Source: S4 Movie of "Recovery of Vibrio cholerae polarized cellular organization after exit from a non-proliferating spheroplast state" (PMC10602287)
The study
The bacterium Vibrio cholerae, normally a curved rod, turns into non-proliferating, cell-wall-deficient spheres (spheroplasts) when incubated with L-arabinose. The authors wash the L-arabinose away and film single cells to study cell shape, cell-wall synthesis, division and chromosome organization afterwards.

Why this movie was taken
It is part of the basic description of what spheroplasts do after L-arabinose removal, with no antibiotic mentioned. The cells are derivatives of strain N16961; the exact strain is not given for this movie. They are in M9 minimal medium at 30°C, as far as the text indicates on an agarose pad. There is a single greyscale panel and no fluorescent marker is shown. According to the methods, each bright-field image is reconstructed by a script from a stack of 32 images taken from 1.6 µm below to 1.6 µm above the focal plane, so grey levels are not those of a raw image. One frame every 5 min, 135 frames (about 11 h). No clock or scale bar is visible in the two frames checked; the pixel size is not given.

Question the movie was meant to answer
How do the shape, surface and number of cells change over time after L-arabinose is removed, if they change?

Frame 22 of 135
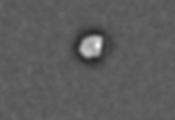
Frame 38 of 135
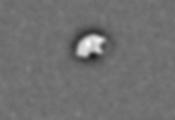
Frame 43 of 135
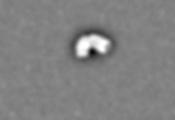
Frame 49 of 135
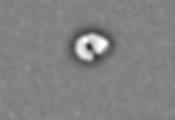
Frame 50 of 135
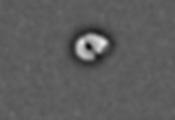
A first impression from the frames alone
The pole that carried the crescent becomes the end that never regains rod width. Seen: the end formed by closure of the rimmed notch (43-46) can be followed as the tapered, then squared end of the broader arm (49-72) and the swollen end up to frame 135. The opposite arm, away from the crescent, elongates first at even width and founds the narrow rods. A faint soft crescent reappears outside the same end around frames 78-88. Inference: leftover periplasm or a poorly attached envelope may be inherited as a lasting polar defect, so one division sorts a healthy rod lineage from a damaged one. This spatial inheritance is more specific than merely unequal width recovery.

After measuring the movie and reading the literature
Pocket-side end stays wide while other end buds rods
In this one recovering cholera bacterium, the end that held a pocket of excess periplasm is still wide when the film stops while thin rods are cut off from its other side, a pattern the authors already show with this very cell in Figure 1B.

What could not be tested comes first: this movie has no periplasmic marker, so whether the pocket persists through the middle of the film, and whether it causes the width, is inferred.

A Vibrio cholerae spheroplast stores excess periplasm as a crescent on one side. Most cells engulf and expel it; in 6% of cases this fails or needs several attempts. This movie shows one of the failures.

The observation largely holds for this one cell. The clear layer on the right is real: the optical halo is 13-15 px wide there in frames 8-31 against about 10 px at the top, and normal by frame 43. The end formed there can be followed without a jump to frame 135. Before crowding it is 11-14 px wide, while the opposite arm narrows from 9.6 to about 7 px and founds narrow rods. Later widths are unreliable, and 'never' is censored by the end of the film. The faint second crescent is weak, clear only at 82-84; a plainer notch reopens at the same end in 96-124. A second swollen region at upper left shows that this end is not the only abnormal one.

Across three failed-engulfment movies (S4, S5, S6) the wide cell is on the pocket side in 3 of 3 but lasts in only 2 of 3. In S5 a red periplasmic patch persists throughout and caps the broad cell from frame 90; before that, the pocket-side lobe is the narrower part. In S6 the pocket-side body swells to 17.5 px and then reads 7.5 px. With completed engulfment, no wide pocket-side cell remains (0 of 2): in S1 the former pocket end becomes a long filament. S8, without a pocket, leaves no lasting wide cell. Lasting damage at the pole is therefore not supported. That width depends on keeping the pocket is possible but rests on single examples; unremodelled old sphere is a live rival, and so is chance.

The central point is already published. Figure 1B is this same cell, with a star on the periplasmic excess and numbers on three successive rods; its legend says rods form opposite the excess and are separated from the original cell by division. S2 Fig shows a similar case in a microfluidic device. The nearest other paper opened describes the single periplasmic compartment in antibiotic-made spheres.

Verdict: mostly right and already in the source paper; the spatial sorting is seen, the lasting defect is not shown, and one of three movies speaks against it. The useful test is to score, in periplasm-marked recoveries, whether width falls after the pocket leaves.

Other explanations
1. Permanent inherited polar defect. For: wide to the end in S4 and S5 (2 of 3). Against: S6 narrows (1 of 3); S1 pocket end becomes a filament; no damage marker. About 10%.
2. Wide cell is only old sphere not yet remodelled; the pocket is a bystander. For: broad body hardly moves in S4; in S1 the last broad part is the side away from the pocket. Against: in S5 the broad cell grew at the pocket; S8, with no pocket, leaves no lasting wide cell. About 30%; can be combined with the best explanation.
3. Chance side. 3 of 3 on the pocket side has probability 1/8 with equal sides; 2 of 2 lasting ones 1/4. Movies were chosen by the authors, so counts here do not exclude it. About 15%.
4. Optics, image reconstruction or touching cells. Affects late widths and could give the 78-88 rim (about 40% for that rim alone); cannot give the broad body of frames 46-74, before crowding. About 3% for the main observation.
The percentages are not exclusive.

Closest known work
Nearest: PMC10602287 (source, opened), same cell and same arrangement in Fig 1B; left over as new is only the measured width, the renewed notch at 96-124 and its possible dependence on the pocket. PMC4401780 (opened, selected passages): antibiotic-made V. cholerae spheres condense the periplasm into one compartment that pushes the cytoplasm aside; the passages read do not follow pole fate. PMC6463199 (opened, selected passages): E. coli giant protoplasts regenerate to rods; no periplasmic pocket or pole asymmetry in the passages read. PMC7991099 (E. coli L-form reversion) and PMC12528386 (E. coli width, periplasm size and Rcs): abstract openings only. The paper's ref 49 on antibiotic-induced V. cholerae spheroplasts was not found by search, so it is unchecked.

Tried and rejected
Circle width over the whole colony: late values inflated by touching cells; used for position only. Hand-placed FWHM: thin points at 84, 88, 104, 112, 130 and one S6 point at 118 returned 0 because they fell in gaps; the fall to 10.3 px at 130-135 is not accepted as narrowing. Halo test of the 78-88 crescent: clear only at 82-84. S5 patch distance: frames 76-86 go against the claim and are reported. Origin of the short rod beside the wide end at 126-135: not resolvable from the lower cluster. Movie allowance of five is used, so S2, S9, S10 and S29 could not be scored.

